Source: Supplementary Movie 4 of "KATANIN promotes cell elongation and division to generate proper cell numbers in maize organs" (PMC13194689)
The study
Maize has two genes for the KATANIN p60 subunit, Dcd3a and Dcd3b. The authors combine mutant alleles of both and examine microtubules, cell growth and cell division in leaves and roots.

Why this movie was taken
It is one of a set following symmetrically dividing leaf cells whose preprophase bands (PPBs, microtubule bands that form before mitosis at the future division site) differ in form or position. This cell is a dcd3a-2 dcd3b-1 double mutant whose PPB the authors class as misoriented. Microtubules are green (CFP-TUBULIN); TAN1-YFP is magenta, and its signal at the cell cortex is used as a proxy for the former PPB location. Live tissue is from near the leaf base of a 4-week-old plant, on a spinning disk confocal. The printed clock (hours:minutes:seconds) runs from 00:00:00 to 02:50:00; the methods give 10-minute intervals, but the file has only 10 frames, so spacing may be uneven. Scale bar 5 µm.

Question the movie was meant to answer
How do the microtubule arrays change through division in this cell, and where is the division placed relative to the PPB?

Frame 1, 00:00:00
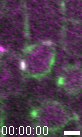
The system is a proliferating maize leaf epidermal cell preparing to divide. Before mitosis, such cells normally gather cortical microtubules into a preprophase band (PPB) encircling the nucleus, usually transverse in symmetric divisions. The band then disassembles, the spindle separates the chromosomes, and the phragmoplast builds the new wall outward to the marked cortex. TAN1 is recruited with the PPB and stays at that cortical site, so it keeps the position after the band's tubulin is gone. KATANIN's p60 subunit severs microtubules, which in other plants helps sort arrays into aligned bundles. With both maize p60 genes mutated, the movie asks whether later arrays follow a misplaced band or correct its tilt.

The cell is now in late preprophase or prophase. Microtubules coat a nucleus about 10 µm across, unevenly, with denser stretches on the flank and basal side, and no spindle has formed. TAN1 and tubulin coincide in a compact spot on one side wall, a PPB seen in cross-section. A fainter patch with both markers lies above the nucleus near the end of the cell, so the band probably runs obliquely from side wall to end wall. The strong tubulin spot near the opposite side wall lacks evident TAN1 and may belong to the neighbouring cell, whose nucleus it adjoins.

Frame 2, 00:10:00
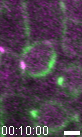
The cell is now dismantling its preprophase band while building up microtubules on the nuclear surface, a late prophase step toward making a spindle. At the side wall, where both markers overlapped, most of the tubulin has gone within ten minutes but TAN1 remains in the same place, so the division site keeps its mark as the band is lost. The patch near the cell end is fainter and now mainly TAN1. Adjacent cells keep their bright tubulin spots, which argues against bleaching.

Over the same interval, the perinuclear array thickens into a nearly continuous arc along the far flank and base, with a smaller accumulation on the opposite upper shoulder. Tubulin freed from the band probably feeds this growth. These two caps lie roughly on either side of the oblique line joining the TAN1 sites, so they may be future spindle poles set perpendicular to the tilted band. Tubulin remains outside the nucleus, suggesting that its envelope is still intact.

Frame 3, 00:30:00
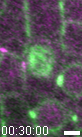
The cell has crossed from prophase into mitosis and is assembling a spindle. Microtubules that had ringed the nucleus now run through the space it occupied, so the nuclear envelope has broken down within these 20 minutes. The array is still broad and its poles poorly focused, suggesting prometaphase or early metaphase. The small dim area inside it may hold chromosomes, which are unlabelled.

Many fibres run obliquely, from the upper shoulder near the TAN1-marked wall toward the opposite lower flank. That matches the axis predicted from the prophase caps and lies roughly perpendicular to the tilted band, so the spindle probably began with the band's tilt.

TAN1 stays at the side-wall site, weaker but unmoved, with almost no tubulin there; the patch near the cell end is no longer distinguishable. The neighbours keep their tubulin spots. The one at the opposite side wall has outlasted this cell's band and has now gained TAN1, as expected of the adjacent cell's own maturing preprophase band; it should not be read as a second division site of this cell.

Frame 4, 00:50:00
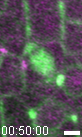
The cell has probably passed through anaphase and is now in late anaphase or telophase, converting its spindle into an early phragmoplast. A dense, compact bundle of roughly parallel microtubules fills the cell centre. Beyond it lies a separate cluster near the upper side wall, with a fainter one toward the opposite lower corner. The dim gaps between bundle and clusters probably hold the separating chromosome sets or reforming nuclei, which are unlabelled. Chromosome separation itself fell between frames, and a late spindle remains possible because no clear tubulin-poor midline is visible.

The clusters lie along the oblique axis already seen in prophase and at 30 minutes, so the tilt has largely persisted through mitosis. This phragmoplast should therefore start out tilted.

TAN1 holds its place on the side wall, about 2 µm from the nearest edge of the central array. The phragmoplast has not reached that wall, so whether it will meet the marked site is still open.

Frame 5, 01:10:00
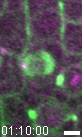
The cell is now in cytokinesis, with its phragmoplast expanding from a compact central bundle into a hollow array. Tubulin has thinned in the middle and gathered at the edges, and the polar clusters have gone. In phragmoplasts generally, microtubules disassemble behind the leading edge, where the cell plate has formed, and new ones are added at the edge. The plate itself is unlabelled here.

Expansion is lopsided: the near edge has reached the TAN1-marked side wall, where tubulin lies around the spot and overlaps it, so this side has met the former band site. The dense far edge is still about 2–3 µm short of the opposite wall. Weaker tubulin at the near edge may mean that disassembly has begun there.

The two edges now face each other almost transversely, so the array looks less tilted than I predicted from the spindle axis. It has probably rotated, although an obliquely viewed ring could look similar. The far edge is not clearly heading for the former TAN1 patch near the cell end.

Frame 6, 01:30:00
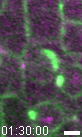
The cell has probably finished cytokinesis on one side and is still building its wall on the other. Next to the TAN1-marked side wall the phragmoplast has disassembled, leaving almost no tubulin there while TAN1 holds its place. Since the array reached that spot by 01:10:00, the new plate has probably attached at or very near the former band site, although the plate itself is unlabelled.

The remaining microtubules form a narrower, brighter arc that has advanced only about 1–1.5 µm in 20 minutes and now lies close to the opposite wall. Tubulin released from the cleared side may be feeding this edge, consistent with ongoing disassembly behind it.

The arc curves from the cell's upper interior down toward the far side wall. Seen from the attached site, its middle lies only about 13° off transverse, whereas the original band was tilted by about 40°, so the growing front is still off the marked plane. The phragmoplast may have rotated, or the arc may be part of an expanding ring seen obliquely; one optical plane cannot separate these. With no TAN1 visible ahead of the arc, its final attachment site is still unclear.

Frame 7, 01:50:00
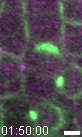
The phragmoplast is still building the wall, but its active edge has swung to the upper end of the cell, toward the site the band had marked. Over 20 minutes the stretch beside the opposite side wall has lost its tubulin, while the remaining microtubules form a dense arc about 7 µm long and have advanced roughly 2 µm toward the end wall. Disassembly of the flank and continued assembly at the upper edge would produce this change; a shift in which part of an oblique ring is in focus could contribute.

Seen from the cleared side-wall site, where TAN1 persists, the arc's middle now lies about 36° off transverse, close to the band's own tilt, and the arc overlies the place where the TAN1 patch by the cell end was seen at the start. The new wall is therefore probably following the tilted band rather than correcting to transverse. In Arabidopsis katanin mutants, a wandering phragmoplast is likewise brought back to the band's plane once one end is anchored there [PMC5443160]. TAN1 cannot be told apart from the very bright tubulin of the arc, so attachment at this end remains unconfirmed.

In the lower neighbour, the tubulin spot on the far side of the nucleus, fading since 01:10:00, has gone, and perinuclear microtubules have built up on that flank. The opposite spot persists. This resembles the dividing cell's own step at 00:10:00, so the neighbour may be losing one side of its band.

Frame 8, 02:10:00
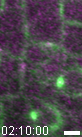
The cell has taken apart its last phragmoplast microtubules, so cytokinesis is probably complete. The dense arc has gone within 20 minutes, leaving only faint tubulin along the end of the cell. The neighbours' bright preprophase-band spots persist, which argues against bleaching or loss of focus. In plants generally, phragmoplasts disassemble once the plate meets the parental wall, though the plate is unlabelled here.

A small TAN1 spot now stands out at the cell end, at the outer margin of the former arc and close to the TAN1 patch seen at the start. Together with the persistent side-wall spot, it supports attachment at both ends of the original oblique band, about 10 µm apart. The mutant cell has therefore probably followed its misoriented band without correcting it. One caution is that TAN1 can also label phragmoplasts, and this patch was undetectable from 30 minutes, so the spot may partly be TAN1 brought by the phragmoplast.

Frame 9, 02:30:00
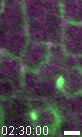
With the phragmoplast gone, the daughter cells are rebuilding interphase microtubule arrays, which now make the new boundary visible. Over these 20 minutes a thin, curved line of tubulin has appeared where there was only diffuse signal. It runs from the TAN1 spot at the cell end, bows into the former cell interior, and returns to the side wall at or just below the other TAN1 spot. These are probably cortical microtubules along both faces of the new wall, though some may surround the smaller daughter's nucleus, since the line partly encircles a tubulin-poor area.

The line cuts off a corner compartment about 6–8 µm across, so the misoriented division has probably produced daughters of very different sizes. That strengthens the case that division followed the tilted band at both ends. The line stays roughly 4 µm from the opposite side wall, so the earlier phragmoplast edge near that wall probably did not attach there.

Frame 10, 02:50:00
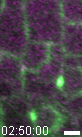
The daughter cells are consolidating their interphase arrays along a boundary that has stopped moving. Over these 20 minutes the tubulin line becomes more continuous, most clearly along its curved middle, while keeping its course and both ends. That stability favours cortical microtubules lining a finished, curved wall over an array around the smaller daughter's nucleus, although the wall itself is unlabelled.

TAN1 still marks the side-wall junction, where it has stayed since the preprophase band. The spot at the cell end is fainter and mixed with tubulin, so evidence for the original cortical mark remains weaker there. The boundary nevertheless joins both places where the band was seen, cutting off a small corner daughter. This mutant cell therefore probably followed its misoriented band, despite a phragmoplast that curved away from the straight path between the sites.

The neighbours still hold their bright bands, and the lower one its perinuclear microtubules, so neither has entered mitosis.

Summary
A dividing plant cell marks its future wall with a preprophase band (PPB), then dismantles the band, separates its chromosomes and builds the wall outward with a phragmoplast. This double mutant leaf cell made an oblique PPB from a side wall to the cell end (00:00). By 00:10 most of the band's tubulin had gone, TAN1 remained at the side wall, and perinuclear microtubules gathered in caps flanking the tilted plane. The nuclear envelope had broken down by 00:30, and a tilted spindle occupied the nuclear space. By 00:50 the cell was probably in late anaphase or telophase. The phragmoplast reached the side-wall TAN1 site by 01:10, when its edges lay nearly transverse, and cleared there by 01:30. Its remaining arc bowed toward the opposite wall, then swung to the cell end by 01:50. It was gone by 02:10. From 02:30 a curved tubulin line, probably cortical microtubules along the new wall, separated a small corner daughter from a larger one and kept its course to 02:50.

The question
The arrays passed from oblique PPB to tilted spindle to expanding phragmoplast to interphase arrays, and the division was probably placed at the misoriented PPB rather than corrected to transverse. The growing edge strayed from the band's plane at 01:10–01:30 and came back toward it by 01:50, after one side had met the marked wall. In Arabidopsis katanin mutants too, spindles and young phragmoplasts rotate, and anchoring one end at the PPB site brings the rest into its plane [PMC5443160]. The movie answers this partly, with good support. At the side wall, TAN1 persists from 00:00 to 02:50 and the boundary meets it. At the cell end, the boundary meets the original PPB location, but TAN1 was undetectable from 00:30 and clear again only at 02:10, so continuous marking is not shown. Frames 00:00, 01:10, 01:50, 02:10 and 02:50 matter most. The paper's companion cells with normal, uneven or one-sided PPBs end with roughly transverse boundaries, which fits the misplaced band, not band loss on one side, as the source of the tilt; maize work reports the same distinction [PMC13615675]. The wall is unlabelled, only one optical plane is visible, and one misoriented cell cannot show what KATANIN loss causes.

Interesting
First, the final boundary lies roughly 2 µm inside the path of the 01:30 arc. The young plate may have straightened after attaching at both ends, or different parts of an oblique ring were in focus. The phragmoplast also lasted at least 60 minutes (00:50 to 01:50), against about 30–40 in the normal-PPB companion cell; katanin loss slows phragmoplast expansion in Arabidopsis [PMC5443160], but two cells cannot establish that here. I am moderately unsure of the geometry; a plate dye such as FM4-64 with z-stacks would separate these.

Second, TAN1 at the cell end fades by 00:30 and stands out again at 02:10, after the phragmoplast arrives. A faint cortical mark may have persisted and been reinforced, or the phragmoplast may have brought TAN1, as it does at cortical sites without a PPB in other maize mutants [PMC11234383]. Confidence in the fading is moderate, in its cause low. Photoconvertible TAN1, converted at the PPB stage, would distinguish retained from new protein.

Third, two neighbours keep a bright tubulin spot for all 170 minutes without visibly entering mitosis, but their bands probably change. The one beside the opposite wall gains TAN1 by 00:30, so its band is probably maturing. The lower one loses the spot on the far side of its nucleus between 01:10 and 01:50, as perinuclear microtubules build up on that flank, which may be uneven band loss in prophase or a shift in focus. Delayed prophase entry is speculative. Timing both sides of the PPB in many mutant and wild-type cells with a cell-cycle reporter would test it.

